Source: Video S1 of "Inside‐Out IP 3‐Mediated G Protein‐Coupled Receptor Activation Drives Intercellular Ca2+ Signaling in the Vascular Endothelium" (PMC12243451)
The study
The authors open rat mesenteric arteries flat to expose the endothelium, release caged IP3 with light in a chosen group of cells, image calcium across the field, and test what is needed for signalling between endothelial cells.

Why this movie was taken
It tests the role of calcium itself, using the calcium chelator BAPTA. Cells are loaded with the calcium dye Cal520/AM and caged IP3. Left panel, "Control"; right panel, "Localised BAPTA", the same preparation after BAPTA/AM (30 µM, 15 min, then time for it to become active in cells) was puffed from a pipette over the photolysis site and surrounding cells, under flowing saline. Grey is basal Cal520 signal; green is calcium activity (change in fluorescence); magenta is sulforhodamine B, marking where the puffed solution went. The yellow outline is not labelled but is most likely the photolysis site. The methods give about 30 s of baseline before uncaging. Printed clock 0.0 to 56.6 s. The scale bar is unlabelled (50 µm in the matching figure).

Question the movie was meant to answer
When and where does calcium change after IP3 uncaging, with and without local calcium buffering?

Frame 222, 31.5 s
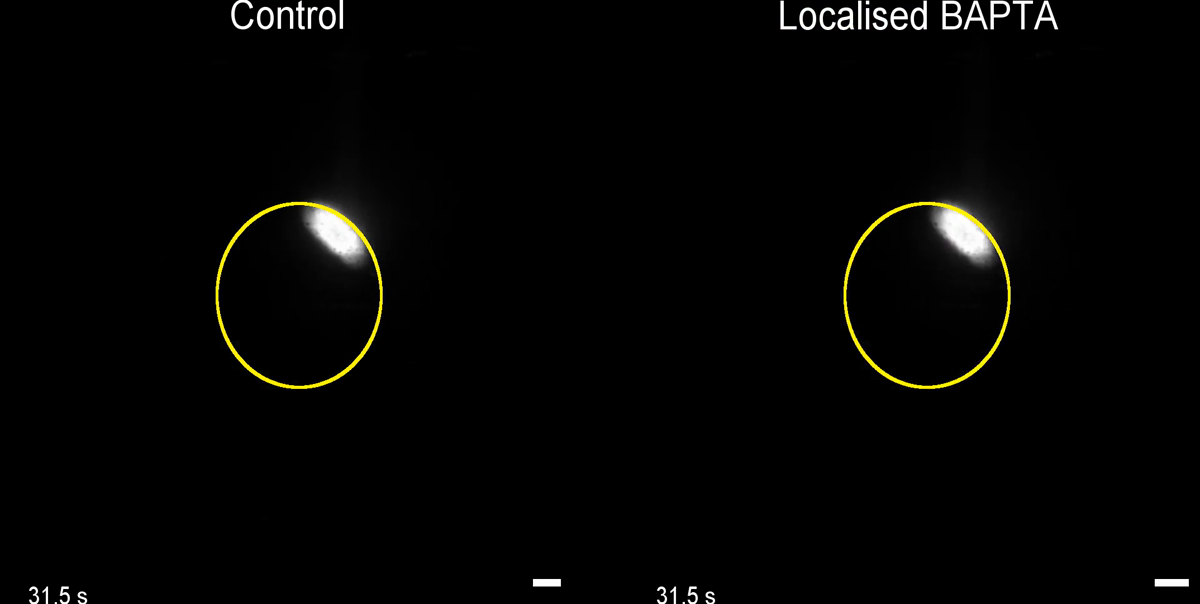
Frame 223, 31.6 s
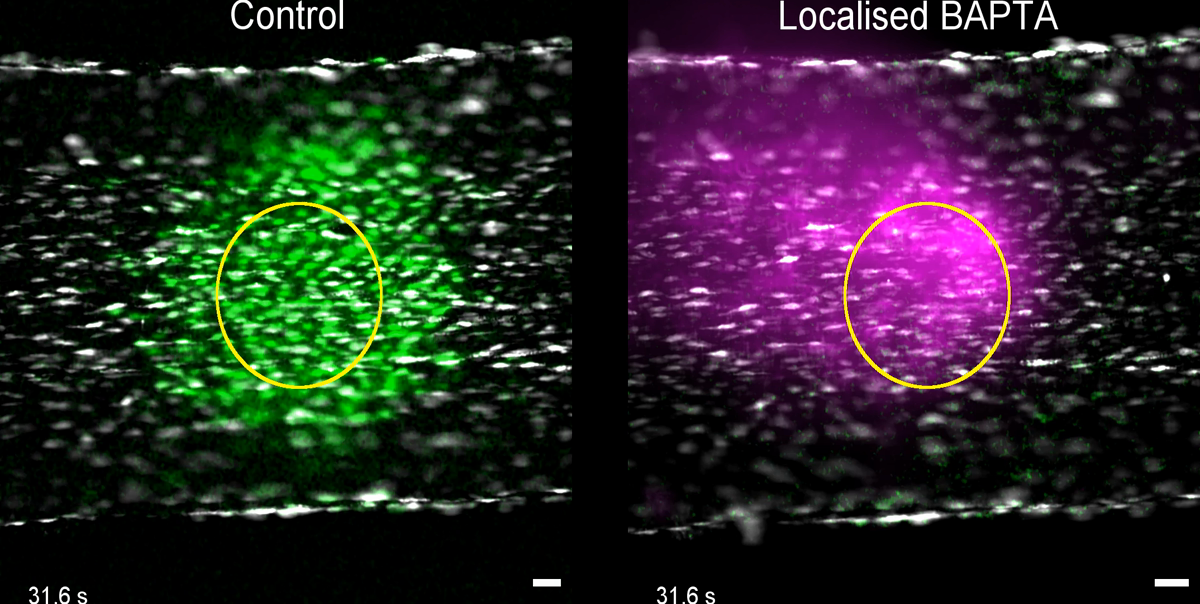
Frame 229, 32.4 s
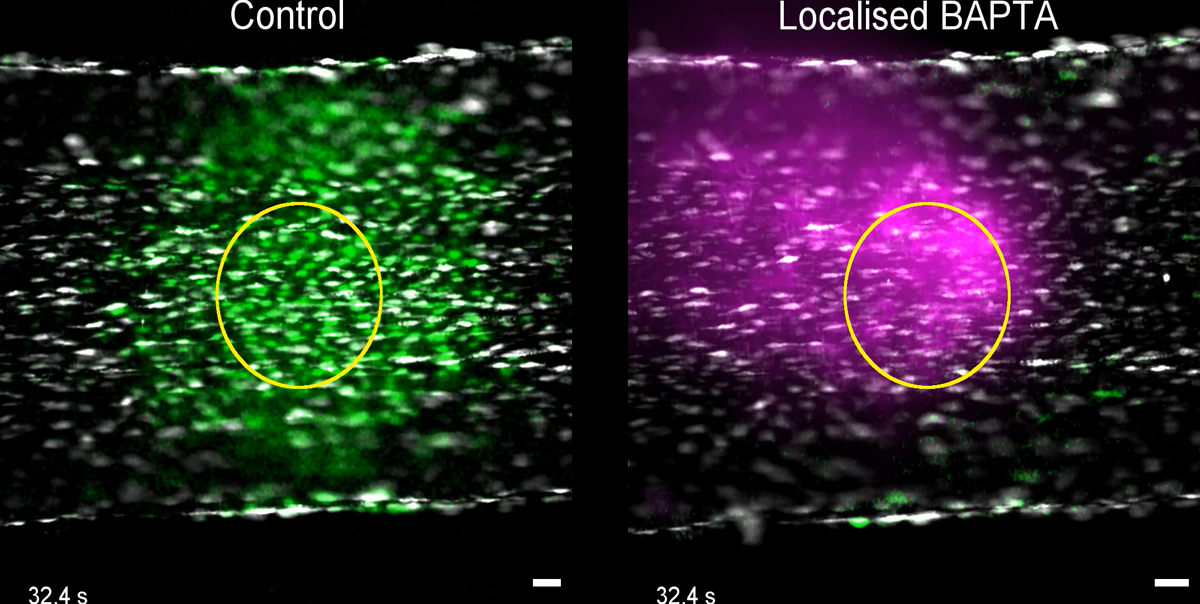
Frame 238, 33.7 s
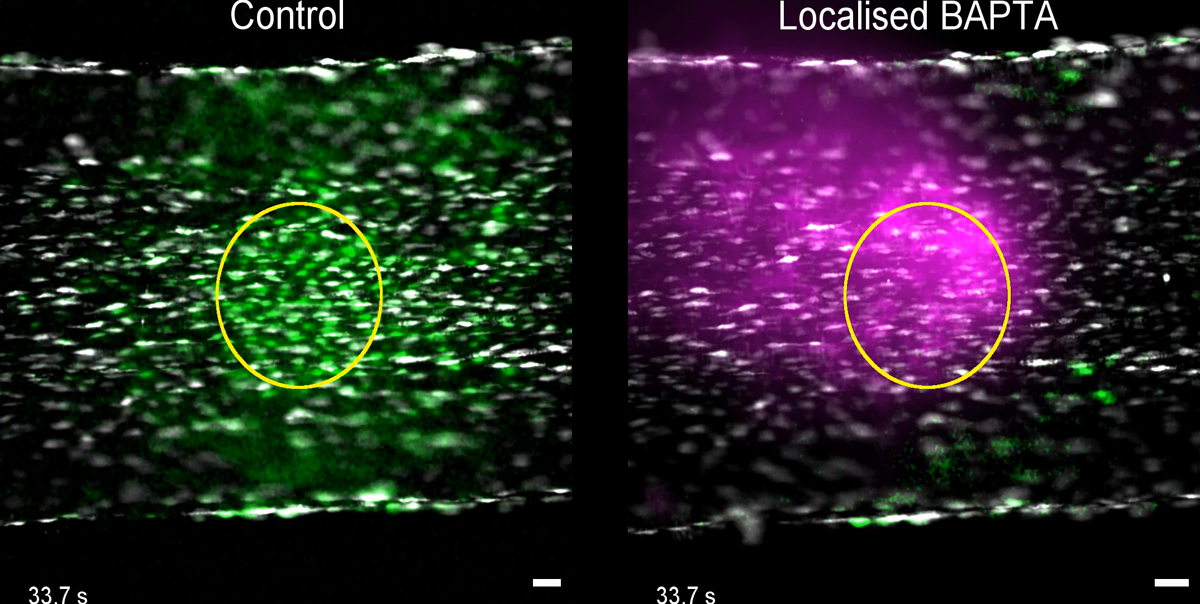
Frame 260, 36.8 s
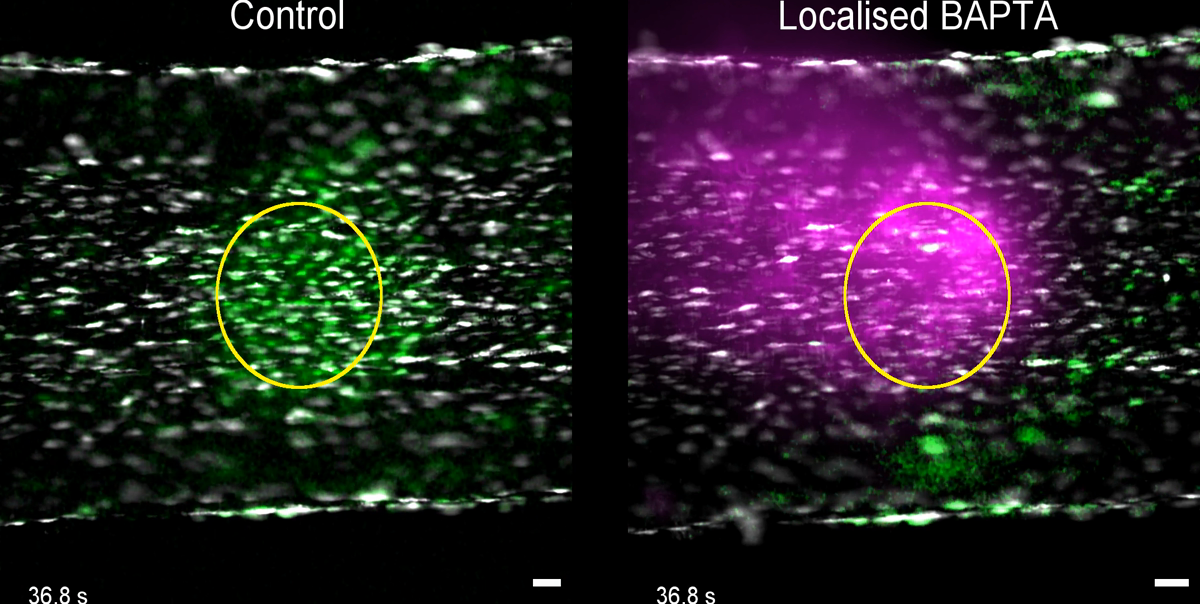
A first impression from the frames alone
Signal seems to cross buffered, calcium-quiet cells and reappear beyond the plume. The frames show groups of unpuffed cells raising calcium from about 33 s, tens to a couple of hundred µm beyond the outline (if the bar is 50 µm), while most puffed cells in between stay quiet. No visible front links them to the patch. From established knowledge, IP3 diffuses too slowly to cover the longer distances in about 2 s, and a small extracellular messenger should also need longer there, although it could plausibly reach the nearer group below the plume. Inference: the buffered cells may pass a signal without a visible calcium rise, for example Gq-driven IP3 production, fast messenger release or electrical coupling. Alternatively, scattered light freed a little IP3 in the unpuffed cells. If transmission is real, calcium would be needed for amplitude and speed but not strictly for passage.

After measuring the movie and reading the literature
Artery cells light up beyond a calcium-blocked zone
When calcium rises are largely blocked where the trigger is released in an artery's lining, many unblocked cells beyond that zone still light up within seconds, as the paper reports from this same movie, although part of the trigger zone was not fully blocked.

The lining of an artery passes calcium signals from cell to cell. This movie asks whether calcium must rise in each cell for the signal to move on. IP3 is freed in a disc of cells, first normally and then after the buffer BAPTA was puffed over the disc and the cells around it.

The main limits come first. No movie here tests light alone, or BAPTA together with Gq/11 block, and dye is only a stand-in for BAPTA. The disc was not fully silenced: 19/69 of its cells rose after the flash, 14 of them among the 24 in its lower part. So whether the signal truly crossed buffered cells is inferred, not seen.

What is seen is clear. Within three disc radii, 100/120 unpuffed cells responded in the 14 s after the flash, against 2/120 and 4/120 in equal windows before. Only 9/155 heavily puffed cells outside the disc did so. There was no measurable drift. The response was not universal: a far lower-right group gave 0/7 against 8/13 in control.

The source paper reports this as its own result. Fig. 1C and the text describe a response outside the buffered region and conclude that calcium is not required. The Gq/11 mechanism is also the paper's. Scattered light looks unlikely because in Video S3, with Gq/11 blocked, cells beyond about two radii stay silent; that is another vessel.

Details in this recording sit less easily with the paper's wording. Unpuffed cells respond about 4 s later than matched control cells (n=49). Their onset does not depend on distance (rho 0.04, n=106; control 0.75, n=440), so no outward front is visible. With partly dyed cells included, far cells precede near ones in four of seven sectors, on the right and above, but not below. Across 195 responding cells outside the disc onset follows dye, not distance.

I think a relay delayed by residual BAPTA is the better reading, at about 55%. The leak rival, at about 35%, is serious: 16/18 of the unpuffed cells active by 33 s lie at or below the lower disc's level. Against it, distance from the lower disc does not predict onset.

So the observation is confirmed but already published from this movie. What remains are timing details from one recording with an ordinary dose explanation, and no second BAPTA movie to test them.

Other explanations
1. Leak: incompletely buffered lower-disc cells start an ordinary wave that runs below and around the plume (about 35%). For: 14/24 lower-disc cells active, and 16/18 early unpuffed cells at y>340. Against: distance from the lower disc does not predict onset (rho 0.07, n=127), no sweep up the right side (rho -0.10, n=80), and upper-right cells start at about 34 s. A true path test needs the field outside the frame, and could not be run.
2. Scattered light freeing a little IP3 (about 3%). Against: Video S3 with Gq/11 blocked, 0.01-0.05 active beyond 2.1 radii (382 cells). Different vessel; no light-only control found.
3. Spontaneous activity as the whole effect (about 2%). For: flickering before the flash in upper and lower right groups. Against: 2-4/120 before, 100/120 after.
4. Extracellular messenger or electrical coupling as sole route (about 5%). Not excluded by the movie; the paper's high-K+ and Gq/11 experiments bear on it only indirectly.
5. Drift or overlay artefact: no measurable shift; the 31.6 s bump affects first-frame onsets only.

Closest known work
PMC12243451 (opened): nearest, same movie, observation and conclusion. It differs in calling the response outward and the site silent. Its reference 10 (not opened, not found by search) is described there as a wave propagating beyond a Diazo-2-buffered photolysis site. PMC9328419 (opened in passages): same group, caged-IP3 waves and gap-junction drugs; no Diazo or BAPTA passage was returned. PMC13738708 (opened, short record only): endothelial injury wave, no BAPTA passage. PMC5640625 and PMC3531288 (search openings only): astrocyte waves, and a model of endothelial calcium waves. Left as new: only timing details from one recording (about 4 s delay, no distance order in unpuffed cells, partial lower-disc response).

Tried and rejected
Rejected: drift; threshold choice as the cause of the right-wedge reversal; spontaneous activity as the whole effect. Tried without support: a detour predicted by distance from the lower disc (rho 0.07) or height on the right (rho -0.10); this does not exclude a leak. Narrowed: a reversed wave, since it fails in unpuffed cells alone and in lower sectors. Corrected: my first report said no wave was seen in Video S2; measurement shows one. Scripts in checks failed.

